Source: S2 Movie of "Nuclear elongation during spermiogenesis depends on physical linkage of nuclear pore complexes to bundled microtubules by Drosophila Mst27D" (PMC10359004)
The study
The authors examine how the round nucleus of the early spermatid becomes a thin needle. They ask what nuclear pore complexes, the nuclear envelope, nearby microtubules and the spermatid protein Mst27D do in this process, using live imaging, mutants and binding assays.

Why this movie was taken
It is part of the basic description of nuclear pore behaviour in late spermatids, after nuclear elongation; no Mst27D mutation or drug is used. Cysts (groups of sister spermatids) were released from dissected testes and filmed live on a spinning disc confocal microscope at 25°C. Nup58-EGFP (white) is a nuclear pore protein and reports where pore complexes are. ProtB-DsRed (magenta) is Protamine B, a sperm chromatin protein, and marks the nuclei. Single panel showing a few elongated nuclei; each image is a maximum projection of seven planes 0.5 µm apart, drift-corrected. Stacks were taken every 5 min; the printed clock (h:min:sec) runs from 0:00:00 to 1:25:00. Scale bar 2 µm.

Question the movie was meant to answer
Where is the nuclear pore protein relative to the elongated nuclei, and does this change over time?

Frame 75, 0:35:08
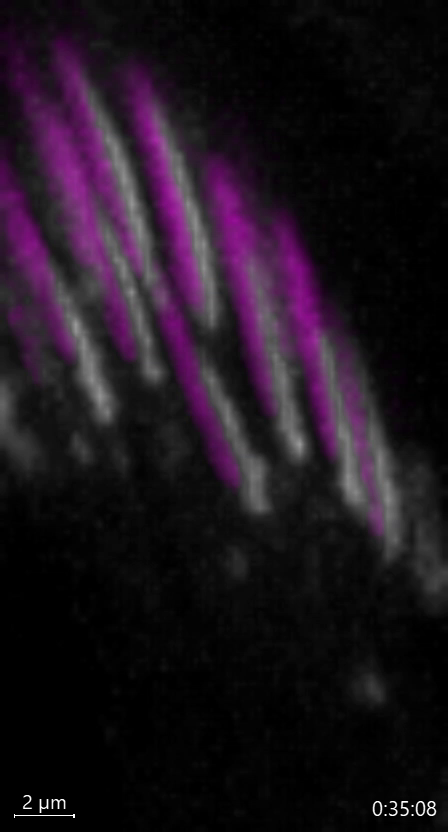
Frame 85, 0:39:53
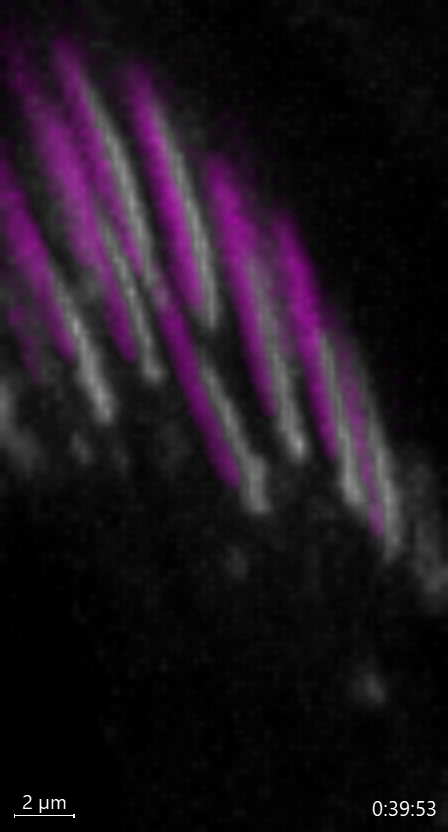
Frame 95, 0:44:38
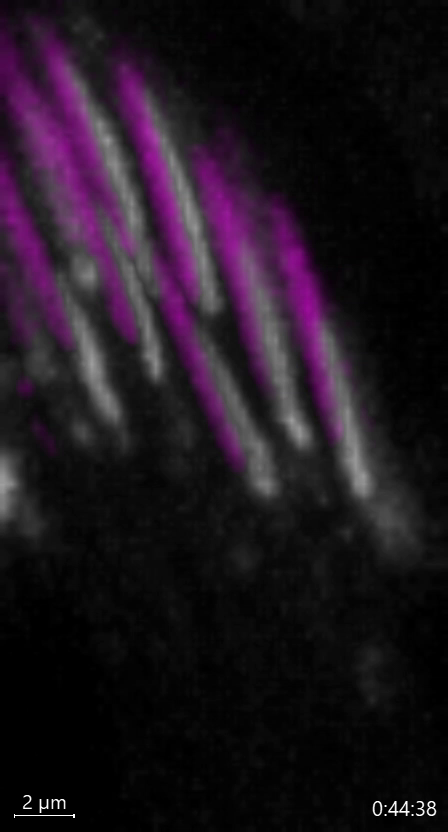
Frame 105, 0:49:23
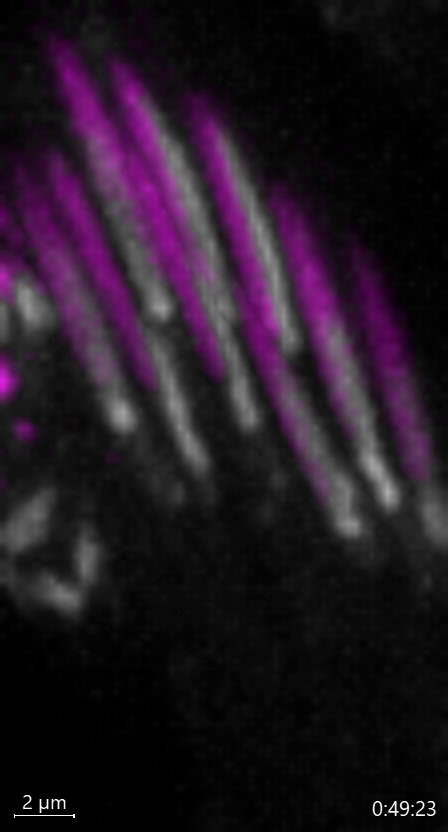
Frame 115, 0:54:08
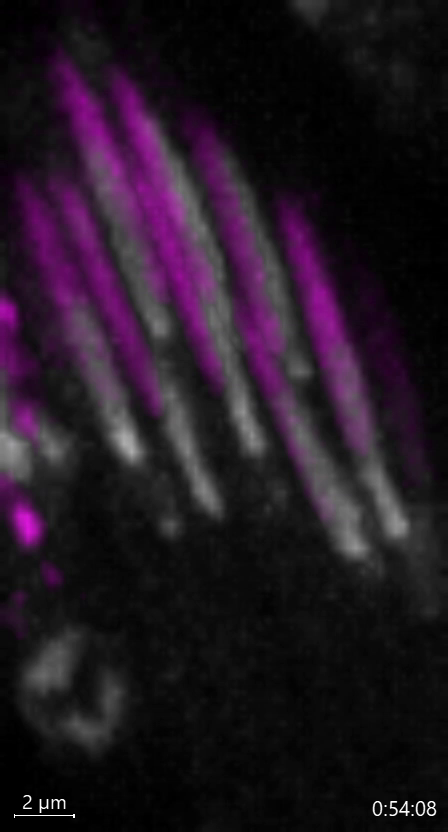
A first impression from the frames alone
The pore domain leaves the nucleus as a coherent rod of nearly constant length, with little trail behind it. Seen: the leading bands keep roughly 4.5–6 µm while overhang rises from about 2 to as much as 9 µm. The rods remain straight, sharply ended and roughly parallel to the nuclei, and the gap between chromatin and rod holds little Nup58. Inference: pores diffusing or exchanging singly should spread, taper or leave a trail. A fixed length and clean gap suggest a cross-linked pore array, a piece of envelope detached as a unit, or pores held on a stiff microtubule scaffold that slides. It is notable that the rod does not round up once it lies clear of the chromatin, as unsupported membrane would tend to do.

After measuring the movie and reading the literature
Sperm nuclei shed their pores as straight rods
In one group of maturing fly sperm cells, the strip carrying the nuclear pores slid off the base of the nucleus as one straight piece about 5 micrometres long in the three cells where it came clear, with little pore protein left in the gap; the source paper already shows and describes this one-piece shedding.

The tests that would decide what the rod is cannot be run on this material: there is no membrane, lamin or tubulin label during shedding, no bleaching and no 3D stack. One indirect test of internal coherence, whether each rod keeps its brightness pattern between stacks, was inconclusive. What follows concerns a few rods in one cyst.

Late fly spermatids discard the strip of envelope that carries their pores. The first reader saw this strip leave as a rod of steady length with little trail. The movie holds 18 real stacks. The best-isolated rod measured 4.9-5.3 µm in 11 of 11 stacks while its overhang rose from 2.2 to 8.9 µm, though its last step of 3.4 µm makes identity there an inference. Two other rods settled at about 5.2 and 4.6-4.9 µm; over the last four stacks all three were steady. They stayed straight and did not widen. Not every rod fits: B4 measured 5.4-6.2 µm until it left the field, B1 and B3 were longer earlier, and stripes with small overhang ranged from 5.4 to 7.2 µm. 'Constant length' holds for a rod during exit, not across cells.

Three of four late rods came clear of chromatin. In both unobstructed gaps at 85 min the Nup58 signal was near background. A synthetic trail at 20% of rod brightness shifted the reading by 0.13-0.15, but a 5-10% trail would be missed, and one rod gave 0.06-0.12 at 80 min. The third gap was spoiled by a neighbour. So a strong trail is excluded, a faint one is not.

This speaks against pores leaving one by one in bulk. It does not separate a detached envelope piece, a crosslinked pore sheet and pores held on a microtubule scaffold. The point that rods do not round up is time-limited: later fixed stages show compact bodies and a later live field shows bent ones.

The paper already reports the event. It says the pore-bearing envelope moves basally and detaches as a single large vesicle, and S7 Fig B-D shows the rods, including this cyst. This differs from the several vesicles in its EM-based scheme, Fig 1B. It gives no lengths or trail measurement that I found, and says the mechanism is not understood. Mst27D mutants shed incompletely, but their nuclei are misshapen, so this does not identify the link as the cause.

The two other movies opened stop before shedding, so there is no independent repeat. Searches gave no second account. Verdict: a sound but small observation, its main reading already in print.

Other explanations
1. Pores leave singly and re-gather. For: B1 and B3 shorten by about 0.7-1.2 µm before or during exit, and a 5-10% trail would be missed. Against: no 20% trail in 2 of 2 clear gaps, no widening, B2 constant in 11 of 11 stacks. About 0.08.
2. Sliding on an intact stiff microtubule bundle. For: the bundle is still there at the end of S6 and Mst27D links pores to it. Against: the paper, citing earlier EM, has dense-complex microtubules disassembled when the NPC-NE separates. Not imaged during shedding. About 0.2 as the cause of straightness; it is compatible with one-piece release.
3. Artefact of the 3 µm slab, drift correction or repeated frames. For: L appears only at 80 min, and tilted rods would be cut short. Against: sharp ends, and B1-B3 staying constant over the last four stacks. About 0.07.
4. Lasting rod shape ('does not round up'). Contradicted: S7D has V-shaped and bent bodies, S7A and Fig 5A late stages show compact blobs. The rod is transient.
5. Several small vesicles in a row, as Fig 1B draws. For: that earlier EM scheme. Against: continuous profiles with low variation in late rods (coefficient 0.07-0.16 in B1-B3 at 75-85 min, usable stacks), though vesicles closer than the resolution limit cannot be excluded. About 0.05.

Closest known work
Nearest: PMC10359004 (opened; source). Same event and same cyst, one-piece shedding stated and illustrated. Left as new: only numbers (length, overhang, trail bound) and the remark that the 'vesicle' is rod-shaped at release.
PMC6711709 (opened in part): yeast meiosis sequesters core pore subunits away from gamete nuclei in an envelope-bound compartment and eliminates them; same principle, no rod.
PMC7529410 (search listing only): ESCRT-III needed for that sequestration.
PMC7765066 (opened in part): filaments linking pores to an ER cisterna beside the early dense complex; no shedding in the passages read.
PMC13104979 (opened in part, preprint): a microtubule cage extends past the neck; a possible guide, no shedding in the passages read.
PMC13142455 (opened in part, preprint): pores in centriole attachment; no shedding in the passages read.
PMC10645079 (opened): no passage on nuclear pores or envelope.

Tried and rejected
Automatic chromatin-base detection failed where neighbours crossed, giving spurious gaps of 5-6 µm; replaced by hand-read bases. B3 at 45-55 min gave 6-11 µm because another stripe lay in line; excluded. Mis-seeded profiles of frame 164 were re-seeded. Time labels in a check are 5 min low for the last two stacks. My earlier statement that stripes shorten from about 7 to 5 µm as they leave is withdrawn as a general claim: it compares different cells, V is 5.4-5.6 µm with small overhang, C is 6.9 µm at 1.9 µm overhang, B4 does not shorten. Persistence of internal pattern was inconclusive. Integrated brightness cannot separate compaction from loss because focus and bleaching vary.

